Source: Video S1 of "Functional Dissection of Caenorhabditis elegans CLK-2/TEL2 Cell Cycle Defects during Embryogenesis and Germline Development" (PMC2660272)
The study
The authors use 4D microscopy and cell lineage analysis of living C. elegans embryos, together with germline staining, to ask what the conserved gene clk-2 does in development and the cell cycle. They compare wild type with temperature-sensitive clk-2 mutants.

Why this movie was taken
It is the wild-type reference for two companion movies of clk-2 mutant embryos. One embryo is shown in a single panel, labelled "wild-type", by transmitted-light DIC (Nomarski) imaging; there is no fluorescent marker. Embryos were recorded at 25°C as stacks of 25 focal planes every 35 s; how playback frames map to that interval is not stated, and many frames are repeats. It opens with two cells. Late in the movie, cell names are printed on the image (ABala, ABalp, ABara, ABprp, MS). The arrow drawn from MS stands for an inductive signal that this cell is known to send. No clock or scale bar is visible in the frames supplied.

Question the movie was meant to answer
In a wild-type embryo, when and in which directions do the early cells divide, and how are the resulting cells arranged?

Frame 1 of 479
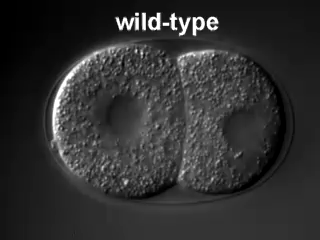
The embryo is at the two-cell stage, between its first division and the next round. The one-cell zygote, polarised by PAR proteins, has divided unequally into a larger anterior cell, AB, and a smaller posterior cell, P1, pressed together inside the eggshell. Contrast comes from refractive yolk granules and other organelles, so nuclei and spindle regions, which exclude them, look smooth.

In other wild-type embryos, cycles here alternate rapidly between DNA replication and mitosis, without growth. AB divides first, across the long axis; P1 follows about two minutes later, along it, because its centrosome-nucleus complex rotates. P1's delay is attributed to unequal mitotic regulators, such as PLK-1, and to stronger replication-checkpoint activity. Division orientation also determines which cells touch and can signal to each other. TEL2 proteins stabilise checkpoint-related PIKK kinases, so the mutant comparison can test whether clk-2 affects this timing and the resulting arrangement.

AB still has a round, sharply bounded central nucleus, so its nuclear envelope is probably intact and it is in interphase or early prophase. The granule-poor cytoplasm beside it is probably around a centrosome. P1's clear region lies toward the posterior and has a less distinct edge, probably a nucleus partly out of focus. Neither cell shows a spindle or furrow.

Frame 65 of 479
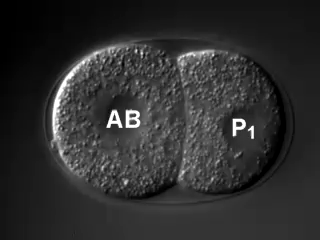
AB and P1 are at the same instant of the cell cycle as before: each nuclear region and the boundary between the cells are unchanged, with no spindle or furrow. Even individual yolk granules hold their positions. In a living embryo, motors and cytoplasmic flow shift granules within seconds, so this is almost certainly one recorded time point held on screen, and the 64 playback frames say nothing about how long interphase or prophase lasts.

The printed names confirm the identities given earlier, and so the embryo's anterior-posterior axis. From other work, AB's descendants make much of the epidermis, nervous system and pharynx, while P1 gives rise to EMS, which produces MS and the gut founder E, and to P2, which continues toward the germline. The MS cell named late in the movie will therefore come from P1, and the four AB-derived cells named with it from AB.

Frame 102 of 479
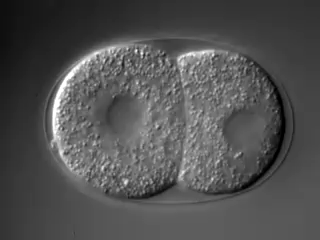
AB and P1 have not advanced: the same granules sit in the same places, so this is still the held time point, and the overall brightening is a display change, not a change in the cytoplasm. No time can be assigned to this interval.

With the names gone, both nuclei can be read better. AB's nucleus is round with a smooth, continuous rim, which supports an intact envelope and a stage before nuclear envelope breakdown. P1's clear region also has a fairly crisp, curved anterior edge but blends into granule-poor cytoplasm elsewhere, so it is probably an intact nucleus beside a centrosomal region, better defined than I first suggested. Neither cell is therefore visibly in mitosis, and AB's expected lead over P1 cannot yet be seen. DIC alone cannot separate late S phase from early prophase here, because no condensed chromosomes are resolved.

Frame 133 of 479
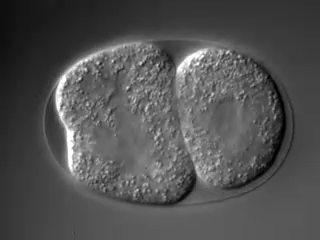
AB has entered mitosis and begun cytokinesis ahead of P1, giving the first visible evidence of their asynchrony. AB's nuclear rim fades and then disappears as clear cytoplasm spreads around it, indicating nuclear envelope breakdown. By the end, AB is elongated across the embryo, its clear regions are stretched along the same tilted axis, and its anterior surface is indented. This fits late anaphase or early telophase, with a one-sided furrow probably driven by actomyosin. The full spindle is not resolved.

P1's nucleus has meanwhile moved from the posterior side to the cell centre while still intact. This is probably microtubule- and dynein-driven centration; rotation cannot be followed without visible centrosomes. P1 is now rounder and its nuclear rim blurred, suggesting that it is approaching or entering envelope breakdown.

AB's lower end is sliding posteriorly along P1. In other embryos, the posteriorly displaced daughter becomes ABp and marks the dorsal side, so this end is probably the future ABp.

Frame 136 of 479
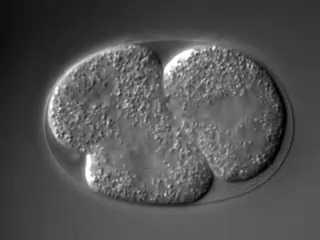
AB's cytokinesis is advancing while its two halves slide past each other, turning a transverse division into a skewed arrangement. The anterior furrow has become a deep cleft, but a strip of clear cytoplasm still links the halves and no matching furrow shows on the P1 side, so separation appears incomplete. Ingression is probably driven by an actomyosin ring closing unevenly.

The future ABa is filling the anterior end while the future ABp slips posteriorly along P1, and P1 bulges forward on the opposite side. Two causes could produce this skew: a spindle lengthening inside a confining eggshell, or counter-rotating actomyosin flows that turn the two halves of the cell. In other embryos, changing those flows changes the rate of AB's skew without changing spindle elongation, which favours the flows (PMC7394549); DIC shows neither. The skew helps set the dorsal-ventral axis and bring ABp against P2, which signals to it through Notch.

P1's nuclear outline has disappeared, leaving a clear zone extended roughly along the embryo's long axis. P1 has therefore probably entered prometaphase or metaphase with its spindle lengthwise, roughly perpendicular to AB's original division axis. Its chromosomes are not resolved, and no furrow is visible.

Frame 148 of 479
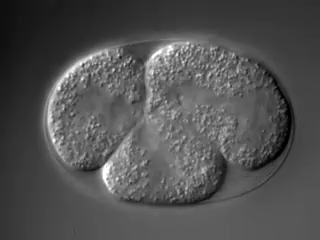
AB has essentially finished cytokinesis while P1 has gone on into anaphase, so the embryo now has three cells and P1's lag is plain. A continuous oblique boundary now divides ABa from ABp and meets P1 at a three-cell junction, replacing the bridge of clear cytoplasm. Final abscission cannot be judged here. Neither daughter shows a sharp nuclear rim, so their nuclei are probably still re-forming.

P1's clear zone has stretched lengthwise into two regions joined by a narrower strip, as expected of separating spindle poles and chromosomes. This confirms a division axis close to the embryo's long axis. The posterior region is broad, spread crosswise and close to the rear cortex; in other embryos, stronger posterior cortical pulling displaces the spindle and makes P2 smaller than EMS. No definite P1 furrow is visible yet.

As P1 lengthens, its front pushes anteriorly opposite ABp, probably the future ventral EMS, while ABp slips further posteriorly and ABa rounds into the anterior end.

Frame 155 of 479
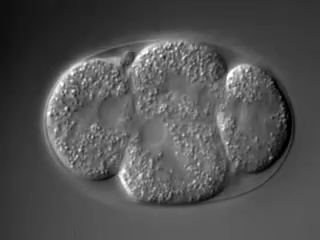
P1 has completed, or nearly completed, cytokinesis, giving the four-cell embryo: EMS opposite ABp, and P2 at the posterior end. A notch first appears in P1's outer surface and then opens into a deep gap, with a continuous EMS-P2 boundary below it. The new boundary lies across the embryo's long axis, confirming P1's lengthwise division. P2 is clearly smaller than EMS, consistent with the posteriorly displaced spindle suggested earlier.

ABa and ABp have meanwhile rebuilt round, sharply rimmed nuclei, so their envelopes have re-formed and they have probably entered the next S phase. EMS and P2 show only diffuse clear zones, so AB's lead has passed to its daughters.

The cells now form a rhombus: ABp and EMS share a broad contact and both touch P2, while ABa is kept away from it. In other embryos, this contact lets P2 signal to ABp through APX-1/GLP-1 Notch and polarise EMS through Wnt and Src; neither signal is visible here.

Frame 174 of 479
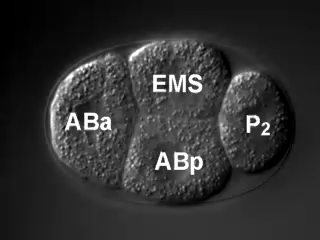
The four-cell embryo is in interphase, with each cell rebuilding or positioning its nucleus before the next division. ABa's and ABp's nuclei leave the border region where they re-formed and move toward their cell centres, ABp's most clearly, while enlarging. The movement is probably microtubule- and dynein-driven centration, as proposed for P1, and the growth fits nuclear import and chromatin decondensation. EMS and P2 now form smaller, distinguishable nuclei, so they still lag the AB daughters. No spindle or new furrow appears, although the names hide the nuclei at the end.

The cells also press more tightly together: ABa loses its rounded posterior edge and flattens along EMS and ABp, while P2 bulges against both. Adhesion by HMR-1/E-cadherin and relaxation of cortical tension after mitosis probably drive this inside the shell. The broad P2 contacts suit the signalling described earlier. The names confirm all four identities, making ABp's side dorsal and EMS's ventral.

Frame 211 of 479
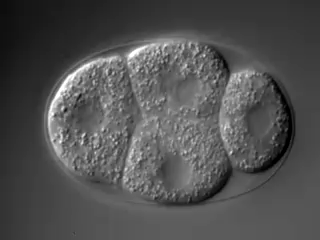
The four-cell embryo is still between divisions; no cell shows a spindle or furrow. The names were printed on a held picture. Yolk granules have since rearranged only about as much as between any two successive recorded pictures, so the embryo has probably advanced by a single recording step.

EMS and P2 keep bounded nuclei about as large as before the labels, so both are in interphase or early prophase. EMS's nucleus has a granule-poor area on its anterior side, probably around a centrosome. In other embryos, P2's Wnt and Src signals turn EMS's centrosome-nucleus complex onto the anterior-posterior axis; this patch would fit that, but one centrosome cannot prove rotation. P2's nucleus lies off-centre, toward the posterior.

ABa's nuclear edge is now diffuse and ABp's partly blurred. Both nuclei re-formed only about six recorded pictures ago, so a change of focus is likelier than early envelope breakdown. The contacts with P2 persist, leaving its signalling routes available.

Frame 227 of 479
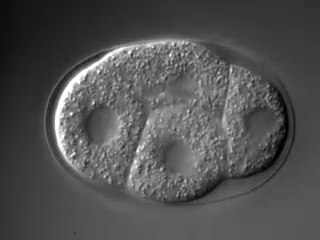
The embryo remains at four cells, and the two AB daughters now carry large, intact nuclei in interphase or early prophase, with no spindle or furrow in any cell. ABa's nucleus goes from diffuse to large, round and sharply rimmed, so its earlier blur was probably a focus effect. ABp's nucleus stays round and moves from the dorsal side of its cell toward the centre, probably drawn by microtubules and dynein.

EMS's nucleus, round and distinct midway through, ends as a vague, irregular clear zone, and the outer part of the EMS-ABa boundary fades with it. Early envelope breakdown could do the first but not the second, so a shifted or tilted focal plane on the ventral side is likelier; the two cells have not fused. In other embryos EMS also enters mitosis after the AB daughters, not before them. P2's nucleus remains intact and off-centre toward the posterior.

P2's curved front flattens against ABp and EMS, and the ventral gap between EMS and P2 closes, while a smaller dorsal gap beside ABp remains. This probably reflects adhesion and balanced cortical tension, and it keeps P2's broad contacts available for signalling to both neighbours.

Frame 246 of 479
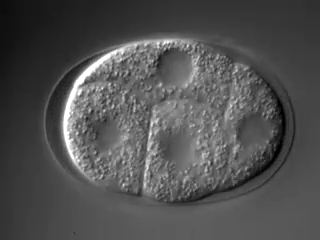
ABa and ABp are probably nearing mitosis together, while EMS and P2 keep intact nuclei. The nuclei of ABa and ABp are round and crisp at first, then both lose their sharp edges; ABa's clear zone shrinks by about a third and ABp's becomes irregular. Sister cells changing together fits late prophase or the start of envelope breakdown, since ABa and ABp normally divide nearly in step. A tilted optical section could add to the blur, and no spindle or furrow is visible yet.

EMS regains a large, round, sharply rimmed nucleus near its ventral cortex, and its boundary with ABa reappears anteriorly. Its earlier vague outline was therefore a nucleus out of focus, and EMS lags the AB daughters, as in other embryos. P2's nucleus stays intact and posterior.

ABa draws back from the anterior shell as ABp and P2 fill the posterior-dorsal gap, and the ABa-ABp boundary becomes more upright. This probably reflects cortical tension and adhesion rearranging or rolling the cell group inside the shell. P2 still touches both ABp and EMS, so its signalling contacts persist.

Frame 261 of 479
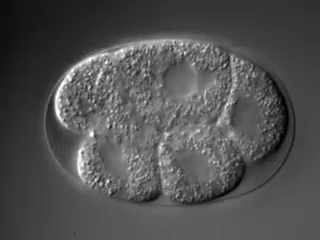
ABa and ABp now divide, while EMS and P2 stay undivided. ABa's anterior surface is smooth at first, then indents in its middle, well dorsal of its border with EMS, and opens into a deep cleft between a ventral-anterior lobe and a dorsal one. This is probably ABa's own furrow, separating ABal, ventral-anterior, from ABar, dorsal. The clear zone just beside the cleft lengthens in the dorsal lobe, and a short boundary appears between the other lobe and EMS.

ABp rounds up, opening clefts from ABa and, dorsally, from P2; its clear zone becomes oblong without a crisp rim. This fits mitosis seen partly end-on. In other embryos ABa and ABp divide left-right, roughly along this viewing axis, and their spindles then skew by about 25 degrees, probably through chiral actomyosin flows (PMC7394549). ABa's daughters are therefore displaced enough to be seen side by side here, while ABp's second daughter probably lies in another focal plane. Overlapping cells would also explain why the central boundaries fade.

EMS keeps a round, rimmed nucleus, with a probable centrosomal patch on its posterior side, so it still lags. P2's clear zone broadens and blurs late, so its stage is uncertain, but P2 still touches EMS and the dorsal AB-derived cell.

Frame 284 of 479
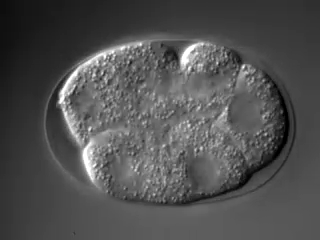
EMS goes through mitosis and begins cytokinesis, a few recorded pictures after the AB daughters, while P2 remains undivided. EMS's nucleus loses its rim, its clear zone spreads and elongates roughly along the embryo's long axis toward P2, and at the end a deep furrow cuts in from the free ventral surface above it. This sequence shows envelope breakdown, spindle elongation and cytokinesis, giving a future anterior MS and a posterior E beside P2. Clear cytoplasm still spans the furrow, so separation is incomplete. In other embryos P2's Wnt and Src signals orient this spindle and make the daughter touching P2 the gut founder; the axis seen here fits, but the signals are not visible.

The AB-derived cells are finishing their round. The ventral-anterior lobe, probably ABal, gains a nucleus-like clear area and a clear boundary with EMS. On the dorsal side, the two cells that are probably ABar and ABpr re-form nuclei and press together until the notch between them closes. Their mutual boundary fades as they flatten, but each keeps its own clear zone, so they have not fused.

P2's nucleus is round and apparently intact, so its earlier blur was not breakdown.

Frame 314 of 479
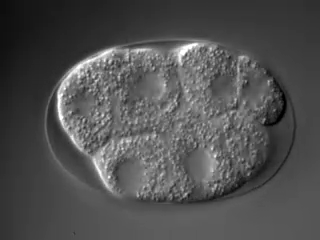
P2 now divides, and EMS's daughters separate and rebuild their nuclei. EMS's furrow closes into a continuous boundary, and a nucleus re-forms on each side of it before moving away, probably by centration: MS is anterior and E posterior. A boundary then becomes visible between MS and the anteriormost cell, probably ABal, whose nucleus is only faintly seen.

P2's nucleus loses its rim, its posterior surface flattens and dents, and a deep cleft quickly cuts in from that free surface, giving a roughly dorsal-ventral division. The ventral daughter, beside E, is P3; it shows a nucleus-like clear zone and a border with E by the end. The dorsal daughter is C, whose nucleus is not visible. In other embryos P2's reversed polarity is what places P3 next to E. P3 looks the smaller in this plane, but one section cannot establish relative size.

The two cells along the dorsal side, probably ABar and ABpr, keep round, sharply rimmed nuclei while P2 divides. They entered interphase earlier, so the AB-derived cells and the P1-derived cells are now clearly out of step.

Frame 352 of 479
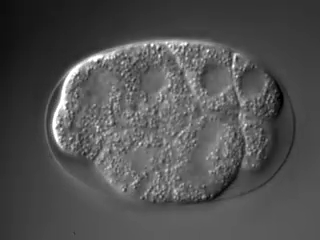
The AB lineage now enters its next mitosis almost synchronously, while the P1-derived cells remain in interphase or early prophase. The nucleus of ABal, the anteriormost cell, swells, then loses its rim, and its clear zone becomes irregular. The two large nuclei on the dorsal side, those of ABar and ABpr, first enlarge and then also blur; ABpr's clear zone stretches obliquely, probably around a spindle. ABal's anterior surface indents at the end, perhaps an early furrow or mitotic shape change.

MS, E and P3, lying along the ventral side from front to back, keep round nuclei, and those of E and P3 enlarge, consistent with re-import and decondensation after their later births. C's boundary with ABpr sharpens, but its nucleus is not visible.

Blurring in all three visible AB cells while their neighbours stay crisp in the same plane argues for envelope breakdown rather than a change of focus. In other embryos, the AB cells cycle faster than MS, E, C and P3, partly through unequally inherited mitotic regulators.

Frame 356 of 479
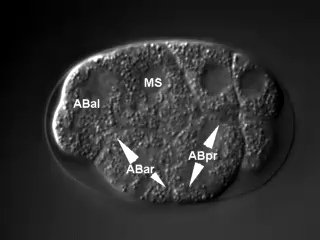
The embryo has not advanced: every nucleus, cell border and yolk granule stays in place, so this is again a held time point. The names confirm the identities: ABar and ABpr are the two dorsal cells, MS is ventral and ABal is anteriormost, so we are probably viewing the right side.

The paired arrowheads appear to mark the division axes of ABar and ABpr, which are steeply angled to each other and converge dorsally. ABpr's long clear zone follows its marked axis, supporting a spindle running from ventral-posterior to dorsal-anterior. ABar's clear zone is compact, so its axis cannot yet be verified from the cell itself.

In other wild-type embryos, ABal, ABpl and ABpr divide roughly in parallel, while ABar divides nearly perpendicular to them. That exception needs Wnt signalling through the Frizzled MOM-5 and CED-10/Rac; when the rotation fails, ABarp instead of ABara touches MS and receives its induction (PMC2814829). Contact with C is thought to supply the cue, but neither that contact nor the signal is resolved here.

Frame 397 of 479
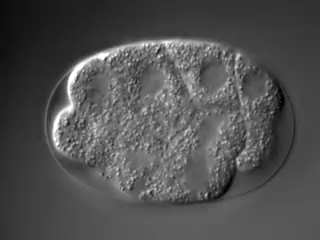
The AB-derived cells are moving from mitosis into cytokinesis, while MS, E and P3 keep round nuclei and show no furrow, so the two lineages' cycles stay clearly out of step. ABal's shallow anterior dent becomes a deep cleft between a ventral and a dorsal lobe, supporting my earlier reading of an early furrow. No matching furrow appears on its inner side, so separation is probably incomplete.

ABpr's clear zone becomes two broad areas joined by a narrower strip, as expected in anaphase or early telophase, along the axis the arrowheads marked. ABal's furrow implies a roughly similar axis in this view, fitting their usual near-parallel divisions. ABar shows only an ill-defined clear zone, and its borders with its neighbours have faded, so its exceptional axis still cannot be confirmed.

ABpr also pulls away from C dorsally, opening a notch, probably through mitotic cortical stiffening and spindle elongation. Their contact persists deeper in.

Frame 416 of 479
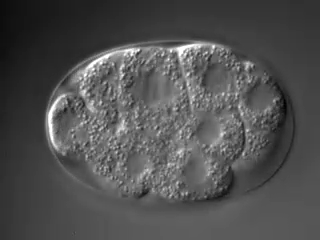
The AB-derived cells are finishing cytokinesis and rebuilding nuclei, while MS now appears to be starting its own mitosis. ABal's cleft extends inward until a clear boundary separates an anterior daughter from a more ventral one, probably ABala and ABalp. A border between ABalp and MS sharpens too, and a small gap opens briefly deep among the cells as they round.

ABpr's two clear regions resolve into separate nuclei along its earlier spindle axis, with a bright boundary appearing between them. The more posterior-ventral daughter is probably ABprp. A dorsal cleft separates the other from an ABar-derived cell. Only one compact nucleus is clear there, so ABar's axis remains unproven.

MS's nucleus swells and its clear zone widens along the embryo's long axis, losing its sharp rim, which suggests late prophase or envelope breakdown. Its streaks are probably not resolved chromosomes. E's rim softens, but P3's stays distinct, consistent with MS and E dividing before P3.

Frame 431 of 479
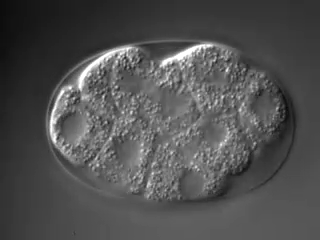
MS passes through mitosis ahead of E and P3 and begins cytokinesis. Its clear zone stretches obliquely and then resolves into two regions joined by a narrower strip, as expected when spindle poles and chromosomes separate in anaphase. The ventral surface above the strip dents, then quickly opens into a deep cleft on MS's own side of its border with E. This is probably an actomyosin furrow separating future MSa, anterior-ventral, from MSp, posterior and deeper; the halves still appear connected.

E's nucleus becomes distinct again before ending smaller and blurred, so its earlier softening was not breakdown; early mitosis or defocus could explain the late change. P3 stays undivided with a visible nucleus.

ABala's nucleus and that of the probable ABar daughter enlarge, consistent with nuclear import and chromatin decondensation. The dorsal cleft beside ABpr's daughter narrows into a flatter contact, probably through adhesion and post-mitotic relaxation, while that daughter's nucleus moves toward the dorsal cortex.

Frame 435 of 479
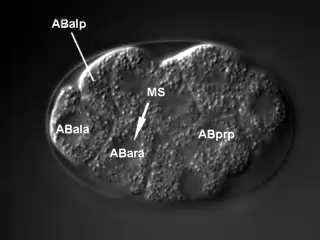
The embryo does not advance here: MS's cleft and its connected clear regions, the neighbouring nuclei and individual yolk granules all stay in place, so this is another held time point. The names confirm ABala, ABalp and ABprp, and identify the probable ABar daughter as ABara.

The arrow from MS to ABara represents the signal, which DIC cannot show. In other embryos, MS activates the Notch receptor GLP-1 in ABara and ABalp at about the 12-cell stage, inducing them to make part of the pharynx. It depends on contact, so division axes help decide who receives it. ABalp shares a clear border with MS and lies between MS and ABala, at least in this plane, which fits ABala not being induced. ABara lies beside MS, but their shared border is too faint to confirm contact. Because MS is already dividing, signalling has probably begun earlier, and MS's daughters may prolong it.

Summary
The embryo divides without growth. Polarised inheritance sets each cell's cycle speed, spindle orientation sets its neighbours, and contact allows signalling. Four stretches are held pictures (1–105, 174–210, 356–396, 435–479). Between them the recorded pictures change at an even pace, about one per 3.75 playback frames.

AB lost its nuclear envelope by about 125 and was furrowing at 133. P1 reached anaphase by 148 and was dividing at 151–155, giving ABa, ABp, EMS and a smaller P2. Nuclei then re-formed and centred as the cells flattened together. ABa and ABp blurred together by 246 and divided at about 257–261. EMS lost its envelope at about 265 and furrowed by 284, giving MS and E; P2 cleaved at about 303–306, giving C and P3. The next AB-derived round ran from 352 to 416, with MS, E and P3 undivided. MS was cleaving by 431, before E or P3, and frame 435 shows it among named AB descendants. The marked signal itself was never visible.

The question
Largely. The order is clear: AB before P1 (133–155), then ABa and ABp (257–261), EMS (284), P2 (306), the next AB-derived round (352–416), then MS before E and P3 (431). If each distinct picture is one 35-s stack, which the file does not state, P1's furrow follows AB's by about 3 minutes, ABa's follows AB's by about 13, EMS's follows ABa's by about 4, P2's follows EMS's by about 3.5, and MS's follows EMS's by about 16.

AB divides transversely and then skews (133–148), P1 lengthwise (148–155), EMS roughly lengthwise (284) and P2 roughly dorsal-ventrally (306). ABpr divides steeply oblique to the long axis, ABal roughly similarly (356–416), and MS obliquely (431). ABa's and ABp's probable left-right divisions lie along the viewing axis, though ABa's daughters skew enough to be seen apart (261). ABar's distinctive axis is marked at 356 but not verified.

The four-cell rhombus (155–174) is clear, with ABp dorsal and EMS ventral. At 435 ABalp borders MS, while ABara's contact is uncertain.

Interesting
1. Furrows in AB (136), P1 (155), ABa (261), EMS (284), P2 (306), ABal (397) and MS (431) deepen first from an outer, free surface. Cell contact may slow ingression on the opposite side, or rings may close unevenly anyway. I am fairly sure of the pattern in this plane, but not in three dimensions. Testing: image myosin NMY-2::GFP with a membrane marker, and compare isolated with reattached cells.

2. MS is already dividing when its signal is drawn (435), so induction may begin before mitosis and continue from its daughters. In other embryos MS touches ABara at the 12-cell stage, and a failed ABar rotation puts ABarp there instead (PMC2814829), so contact at that stage matters. The overlap with division is clear; the signalling time is a guess. Testing: combine a live GLP-1 activity reporter with membrane imaging, and ablate MS at successive stages.

3. Sisters MS and E separate in timing by 431, although both nuclei re-formed around 292–310. Fate differences probably tune cycle length, as known from other embryos. I am confident of the order, not the mechanism. Testing: follow a CDK sensor and PCNA in wild type and in *pop-1*-depleted embryos, where MS becomes E-like.

